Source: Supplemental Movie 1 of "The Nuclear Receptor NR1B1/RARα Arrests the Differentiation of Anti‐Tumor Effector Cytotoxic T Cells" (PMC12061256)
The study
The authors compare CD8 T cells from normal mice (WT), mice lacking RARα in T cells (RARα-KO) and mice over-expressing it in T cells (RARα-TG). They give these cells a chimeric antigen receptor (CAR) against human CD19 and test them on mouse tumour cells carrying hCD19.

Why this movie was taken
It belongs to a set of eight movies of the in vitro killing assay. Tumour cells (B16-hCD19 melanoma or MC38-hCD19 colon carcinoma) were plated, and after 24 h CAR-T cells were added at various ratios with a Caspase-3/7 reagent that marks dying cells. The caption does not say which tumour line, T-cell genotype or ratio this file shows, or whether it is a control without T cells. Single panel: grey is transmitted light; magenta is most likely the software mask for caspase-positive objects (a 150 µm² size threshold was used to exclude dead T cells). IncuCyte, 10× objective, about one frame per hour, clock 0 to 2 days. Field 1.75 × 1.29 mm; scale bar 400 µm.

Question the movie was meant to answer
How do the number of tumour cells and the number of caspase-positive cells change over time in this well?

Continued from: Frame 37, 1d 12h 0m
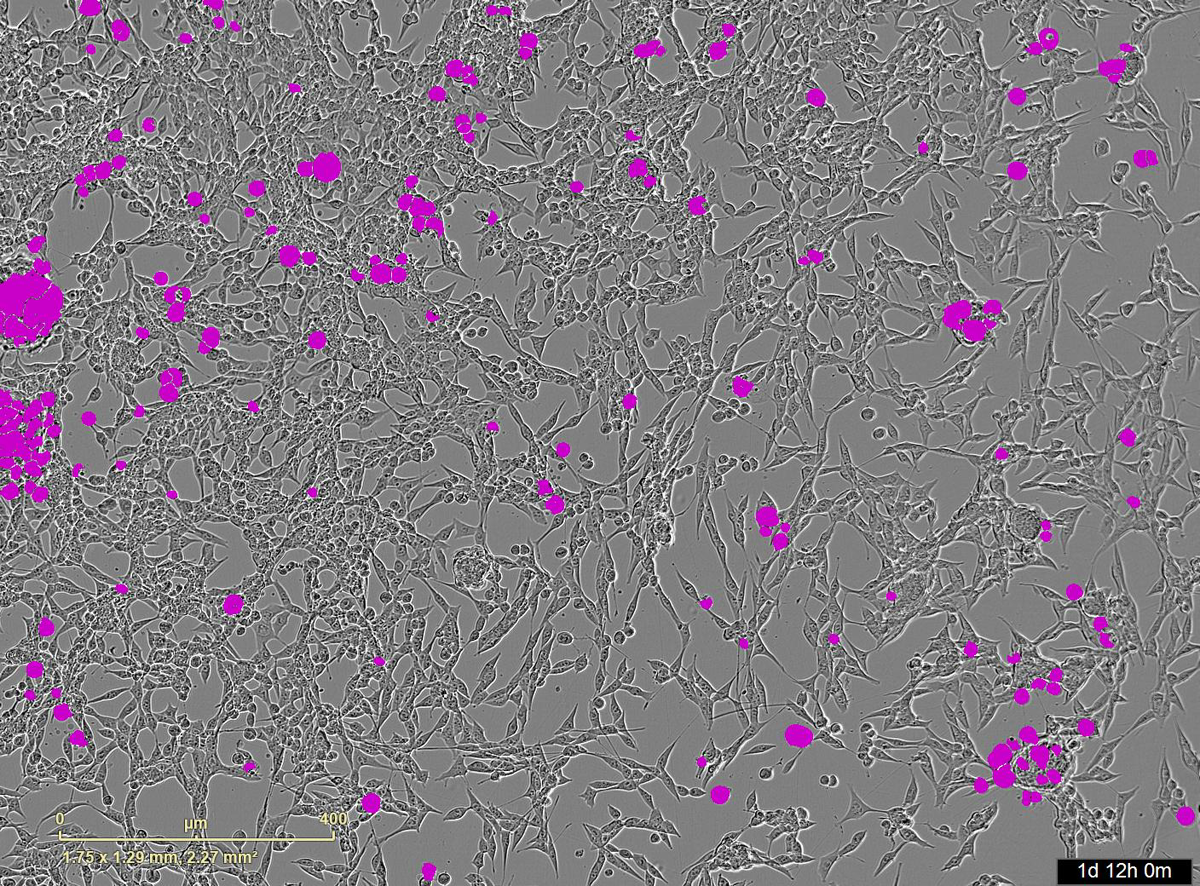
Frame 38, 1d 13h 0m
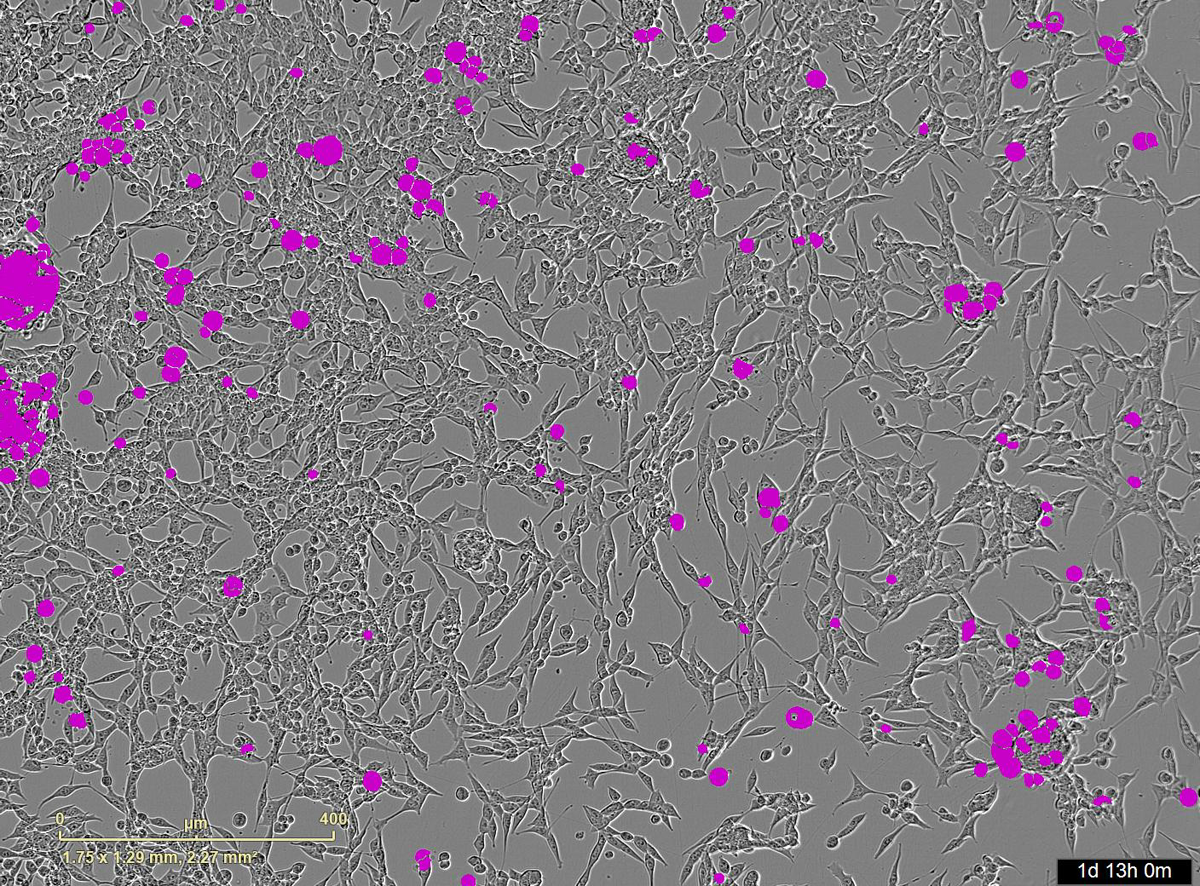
Caspase-dependent death flares locally this hour while the rest of the population changes little. In a dense patch bordering a cell-free gap on the crowded side, marked objects roughly double from about seven to fourteen. Many are close to whole-cell size, so fragments of one apoptotic cell are unlikely to explain the whole cluster. With no T cells visible around them, the likeliest reading is that neighbours under a shared local stress reached caspase activation almost together; signals released by the first dying cells are another possibility.

The two large aggregates don't advance further: both stay extensively positive, with no gain in marked area. Elsewhere most marked cells are the same corpses, with a few isolated additions among spindle cells. A slight field shift changes which cells count at the edges. Surrounding tumour cells remain spread and the gap does not visibly widen, so there is still no collapse.

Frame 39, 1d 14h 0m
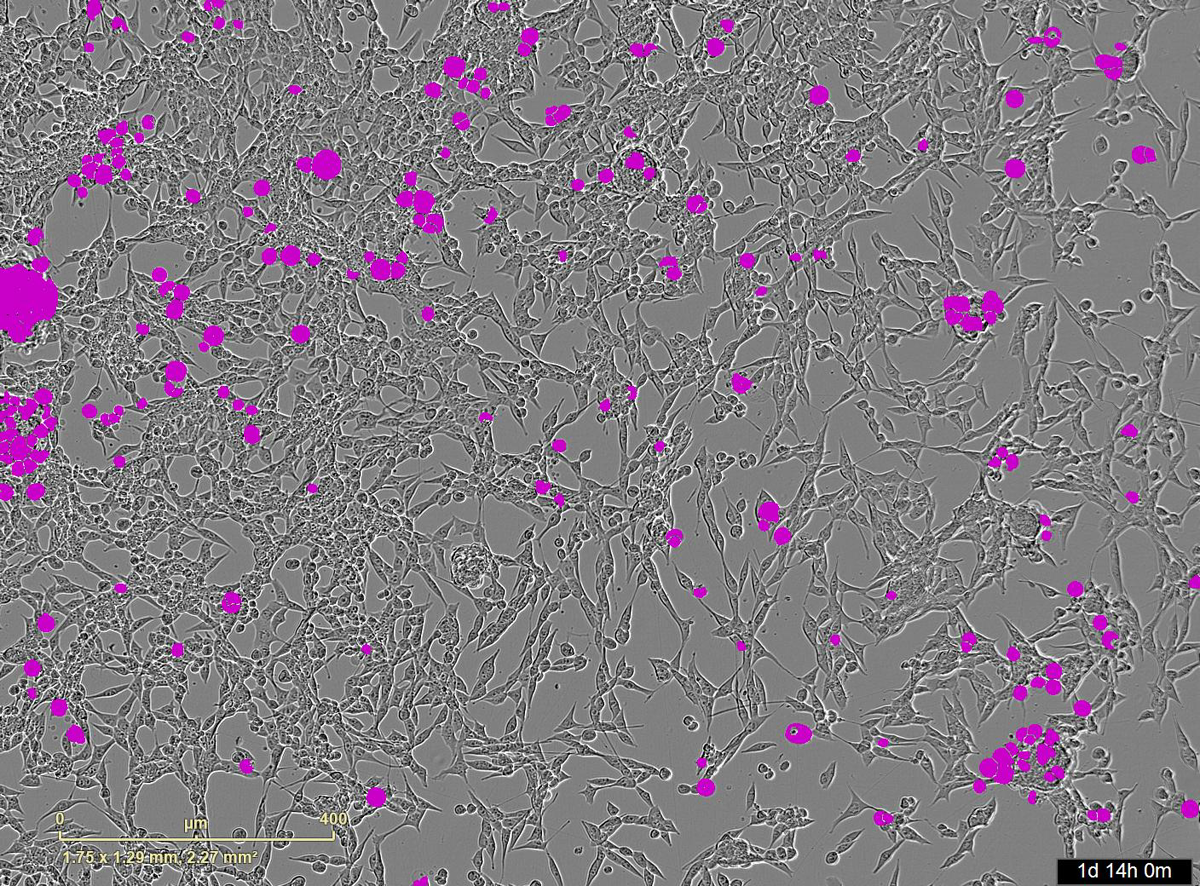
Caspase activation goes back to starting as scattered single cells and small groups, and the dense focus that flared last hour nearly stalls, gaining at most one or two marked cells. A process that keeps spreading from cell to cell would have grown further, so that focus looks more like a brief burst from a shared stress.

New deaths include a compact group in the upper mid-field and whole-cell-sized objects within the crowded network. Three small objects also appear together beside an existing corpse in a cell-free gap. They lie near the size cutoff, so they could be apoptotic fragments or small dying cells that drifted in.

The upper aggregate remains almost uniformly positive, while the lower one resolves into separate objects, with little change in how much of either is marked. A compact mid-field clump remains unmarked. Most spindle cells stay attached and cover hardly changes, so death still isn't collapsing the population, and T cells remain absent from view.

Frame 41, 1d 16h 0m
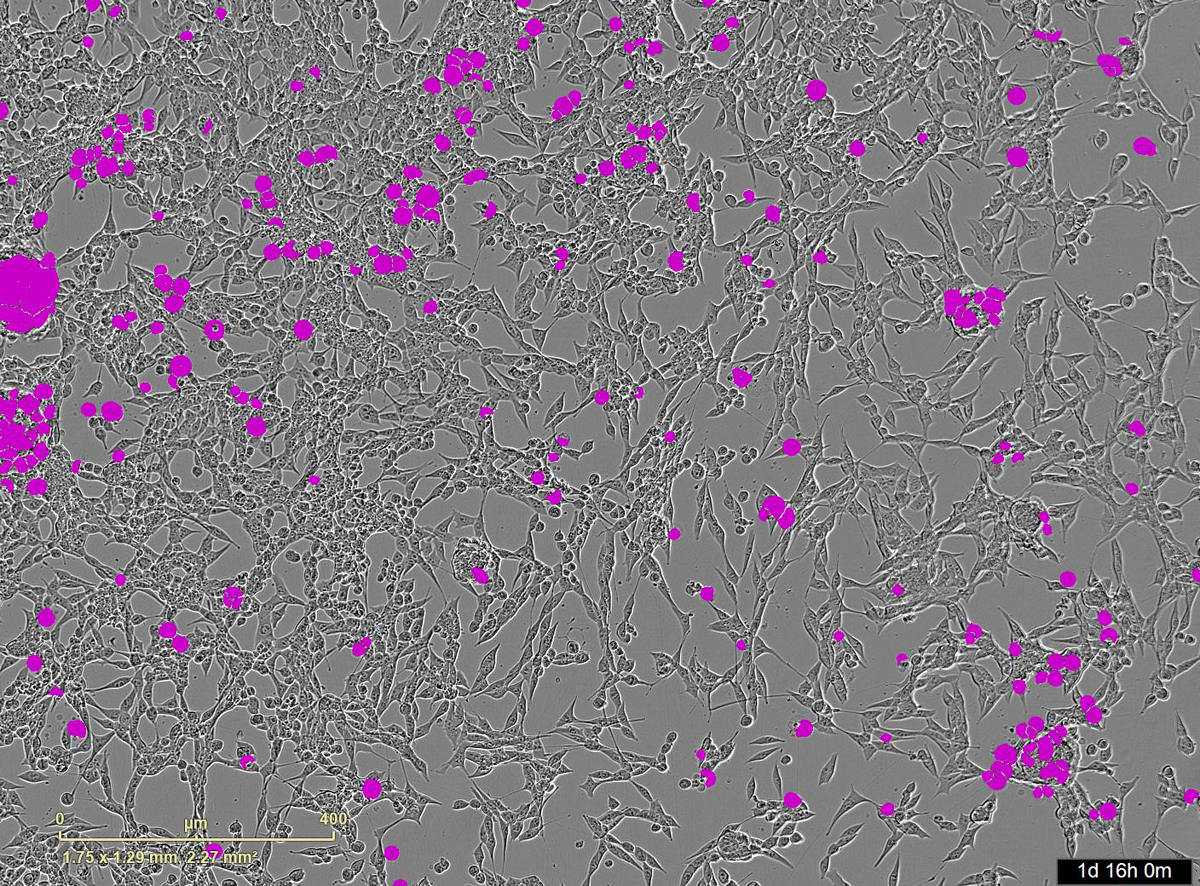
Caspase-dependent death continues by slow recruitment at many sites, partly offset by dying cells losing their signal, so the marked total rises only modestly over two hours. An aggregate in the upper mid-field gains several positive cells, and single cells newly activate caspases among spread spindle cells on both the dense and sparse sides. Meanwhile a very large corpse in the dense network gives way to a few small remnants by 40 h, and another beside a sparse-side gap shrinks, probably as membranes rupture and dye leaks out.

The three small objects beside a corpse in the cell-free gap consolidate into one round, whole-cell-sized object, so they were probably parts of one dying cell rather than separate cells that drifted in. The compact mid-field clump now has its first positive cell, near its edge, so internal stress may be reaching it late. The earlier dense focus still doesn't expand, and overall tumour cover holds, so death remains too dispersed to clear the population.

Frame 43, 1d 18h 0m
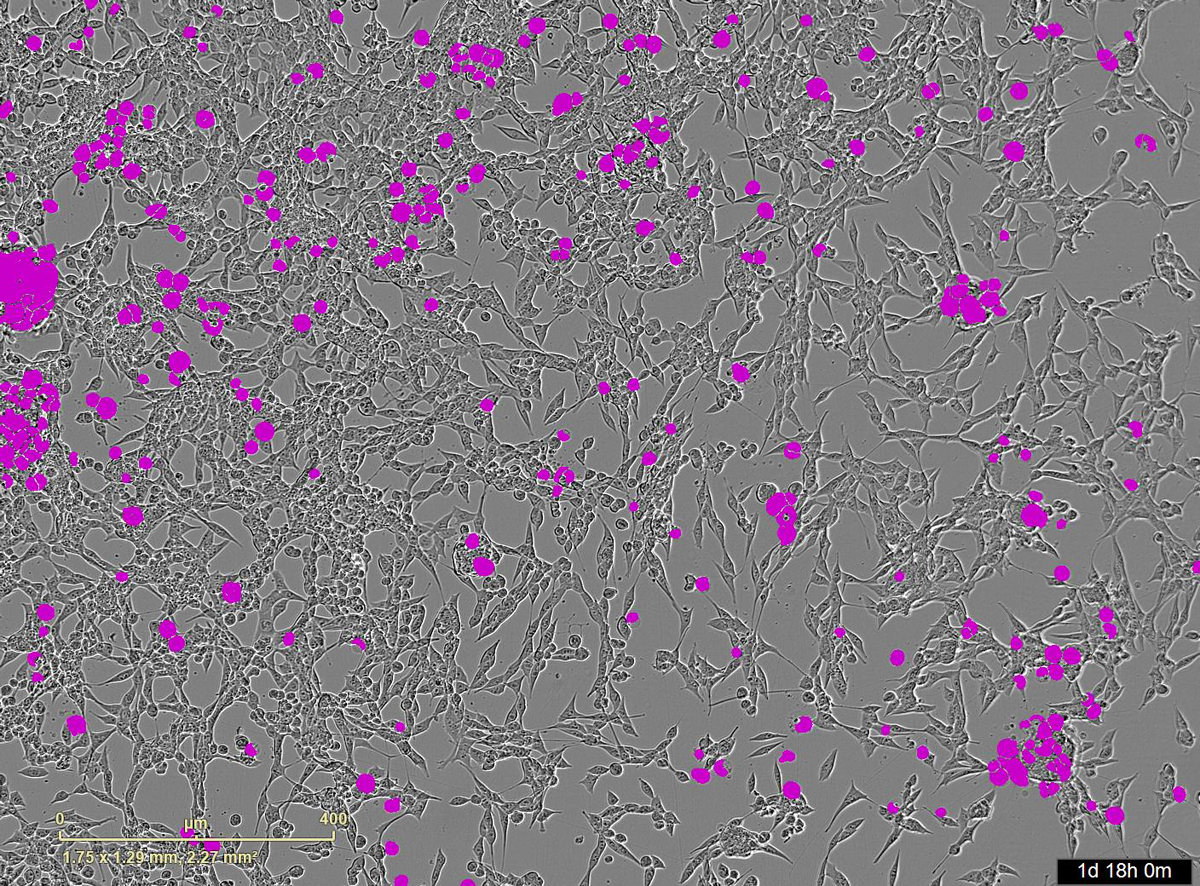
Caspase-dependent death recruits tumour cells at more scattered sites, and marked objects climb from about 148 to 181 in two hours, one of the fastest gains so far, even though signal loss hides part of it. In the crowded region a small positive patch grows over two hours into a whole-cell-sized object, probably one cell rounding up as caspase activity builds. Another whole-cell-sized death appears within the last hour among spread neighbours.

The compact mid-field clump gains a second positive cell beside its first, and a clump on the sparse side acquires a large positive body by 41 h. Stress inside the clumps would fit both. Elsewhere, one sparse-side corpse is reduced to an arc, probably as it loses dye.

A corpse beside a cell-free gap breaks into pieces at 41 h, then reads as one again by 42 h. Such mask splitting could also explain the consolidation I described last time. Most spindle cells stay attached, but open space on the sparse side widens by about one percentage point, from cell loss or contraction. Death there may now slightly exceed growth; no T cells are visible.

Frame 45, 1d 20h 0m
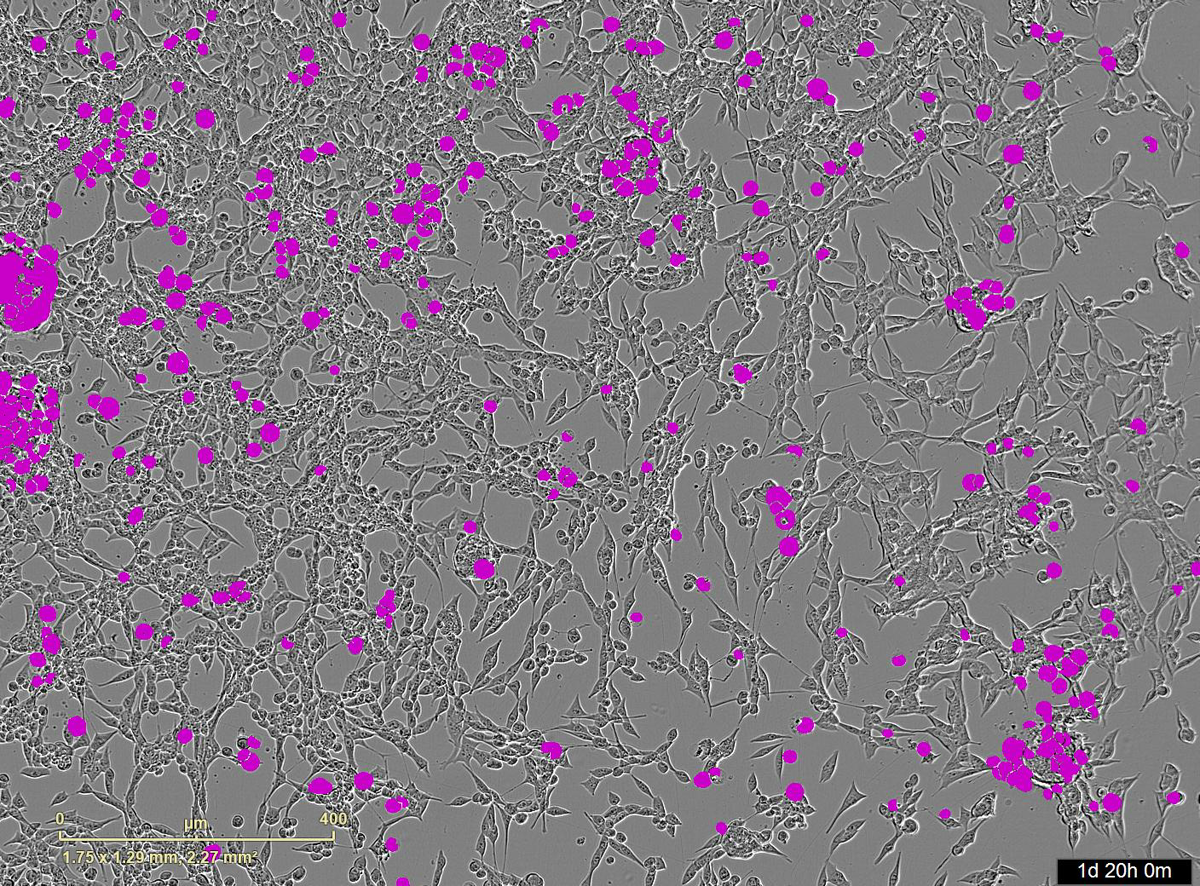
Caspase-dependent death now concentrates most clearly in the upper mid-field aggregate, where positive cells multiply by 43 h and spread to its edges by 44 h. Recruitment there outpaces signal loss, so cells touching one another are activating caspases within hours. A stress shared inside the clump would fit, as would signals from its dying cells. The compact mid-field clump stays at about two marked objects, so clumps still differ in timing.

Older dying cells are breaking down. In the crowded network, a whole-cell-sized death gives way to a row of smaller objects by 44 h, as does the large body in the sparse-side clump. Apoptotic fragmentation would explain this, helped in other cells by a caspase-cleaved ROCK1 fragment that drives contraction and blebbing [PMC11139034], though mask splitting or newly dying neighbours could contribute. A tight group of small objects also appears within the last hour, so the rise in marked objects overstates new deaths. The upper large aggregate loses some marked interior, probably through dye leakage.

Spindle-cell cover barely changes, and no T cells are visible.

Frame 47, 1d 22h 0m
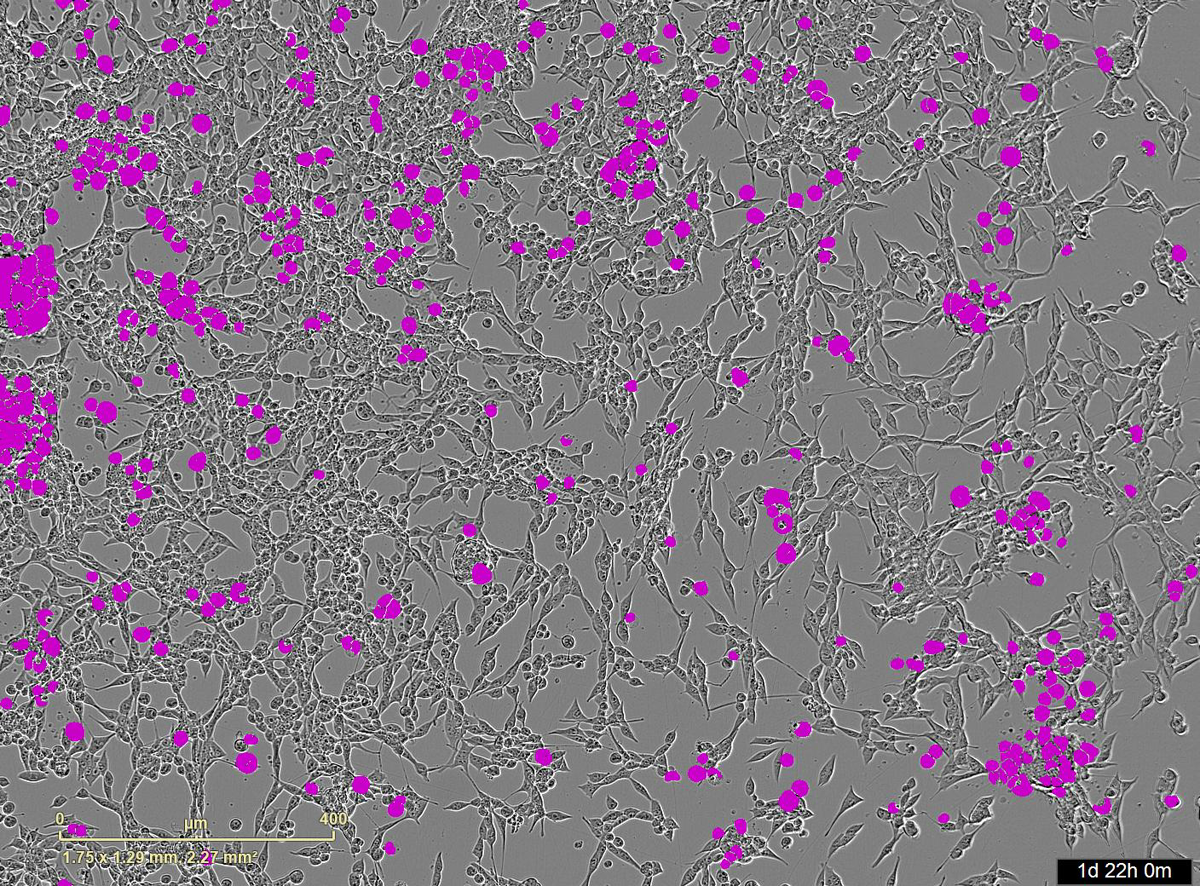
Caspase-dependent death spreads locally through the crowded tumour network, and the well-wide count climbs quickly, from about 200 to 240 marked objects. Beside one cell-free gap, separated dying cells gain positive neighbours by 45 h and join into an almost continuous band by 46 h. A second patch deeper in the network also gains members, as does the upper mid-field aggregate. With no T cells visible, recruitment next to existing deaths points to shared local stress or signals from dying cells rather than serial killing.

A row of small positive patches appears among spindle cells near the sparse side at 45 h and becomes several larger, rounder objects by 46 h. The tight group of small objects I counted last time likewise becomes one whole-cell-sized object, so such patches can be early stages of death as cells round up, not only late fragments. Conversely, a very large corpse in the dense network splits at 45 h and is nearly gone by 46 h, probably through lysis and dye loss.

The compact mid-field clump still has about two marked objects. Most spindle cells remain attached, so death still isn't clearing the population.

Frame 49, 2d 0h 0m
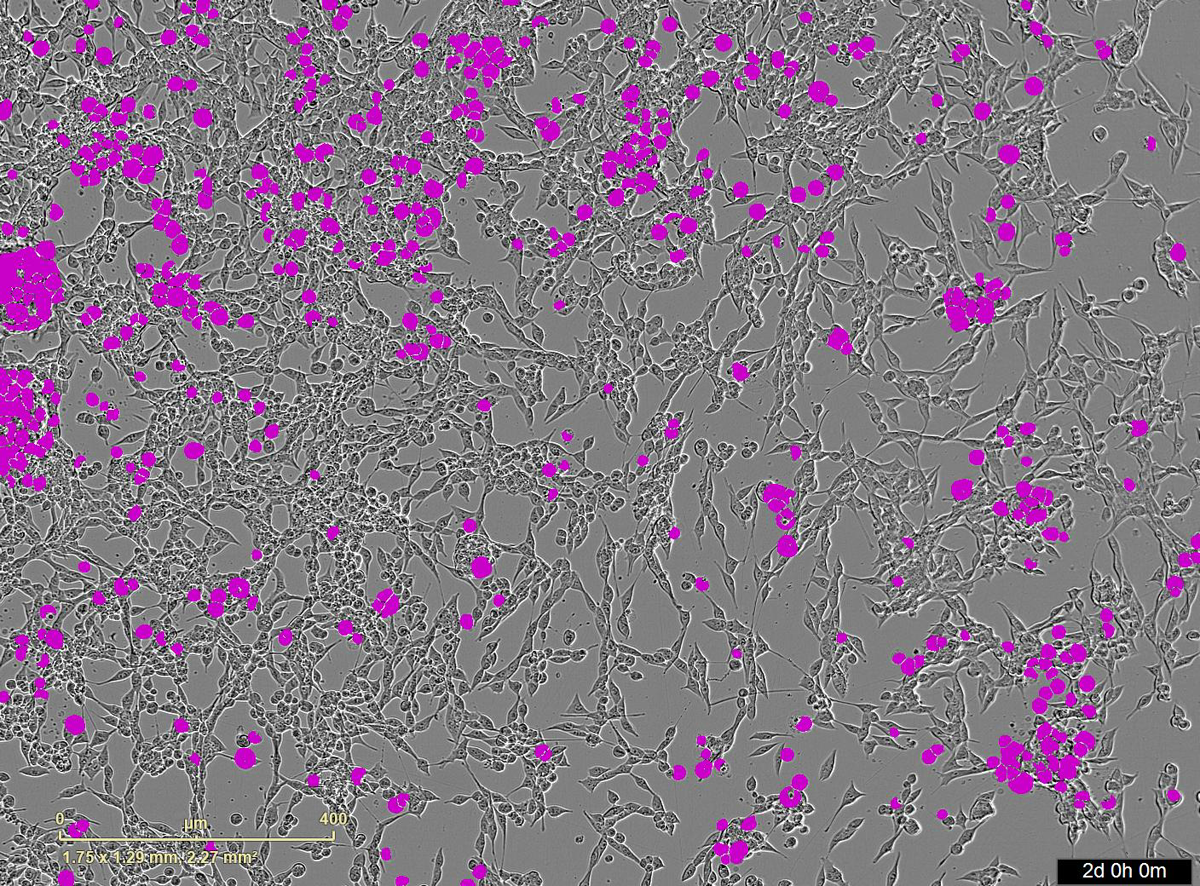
Caspase-dependent death is still recruiting tumour cells at the last time point, mainly in the crowded network. A patch deep in that network fills with scattered positive cells, while a small group appears at 47 h between it and the nearby cluster and persists. The band beside the cell-free gap gains only a few neighbours, so its fast joining has slowed. Positive cells sit among small, bright granular bodies, probably apoptotic fragments and debris, since no discrete round T cells fill the open gaps as they do in the sister wells.

Signal loss continues too: a large corpse in another gap is down to small pieces by 47 h, probably after lysis. The compact mid-field clump still has about two positive cells, with two more now just outside it.

Across two days, tumour cover expanded for a little over a day, then levelled off and slipped slightly on the sparse side, as marked objects rose from none to about 275. Most spindle cells remain attached, so death roughly offsets growth without clearing the population. Because T cells never appear, this well probably measures the background death that any CAR-T killing must exceed.

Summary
Tumour cells divide, migrate and attach while caspase-3/7 activation removes some of them. No T cells appear: in sister wells of similar cells, thousands of small round T cells arrive between 0 and 1 h, but not here. This is therefore probably the T-cell-free control. The cells briefly rounded up after the first image, probably from handling, and largely respread by 6 h. They then expanded to near-confluence on the dense side by 24 h, with only about 20 caspase-positive objects.

Death accelerated after 26 h, reaching about 50 objects at 30 h and 90 at 34 h, when it also spread through the sparse side. Cover peaked at about 28–35 h with open space remaining. That space then widened by two to three percentage points on the sparse side by 42 h, so death or contraction into strands roughly offset division.

From 36 to 48 h, aggregates became strongly positive at different times and clustered deaths grew within the crowded network. Older corpses faded, probably through lysis and dye loss. Most spindle cells were still attached at 48 h.

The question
The movie answers this largely. Tumour cells clearly increased between 6 and 24 h, then cover changed little to 48 h (compare 6, 24, 36 and 48 h). Cover is only a proxy, because overlapping cells can't be counted reliably. Caspase-positive objects numbered none at 0 h, probably before reagent was added, about 6 at 12 h, 20 at 24 h, 113 at 36 h and 275 at 48 h.

That direction is clear, but persistent corpses, merged or split masks and signal loss mean the count is not cumulative deaths. As a likely control, the well shows the background: three sister wells with T cells had about 55–400 objects at 12 h and 390–670 at 48 h. The relative difference is far larger early, so the first day is the cleaner window for comparing killing. The cause of the late death here is not measured; crowding and spent medium are candidates.

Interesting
1. Clumps die on different schedules. The second large aggregate was partly positive by 23 h, while the compact mid-field clump had only about two positive cells at 48 h. Different internal oxygen or nutrient supply could explain this. I am confident of the timing, not the cause. A hypoxia dye, with clumps matched for size, would test it.

2. Late deaths gather beside earlier ones, as in the band at 45–46 h, without visible T cells. Clustering in this assay is therefore not evidence of serial killing by itself; signals from dying cells or shared stress could cause it. Crowding may create some of it. Spatial statistics corrected for cell density, plus medium replacement, could separate these.

3. Some positive bodies in the network reach roughly 35–40 µm, against about 20 µm for most rounded cells (24 and 36 h). One holds that size from 20 to 27 h, then shrinks to about 22 µm at 28 h. They could be cells swelling before lysis, possibly through caspase-3-cleaved gasdermin E [PMC5216131], or signal spreading beyond a small corpse. I am unsure which. A membrane-permeability dye, then gasdermin E knockout, would test this.

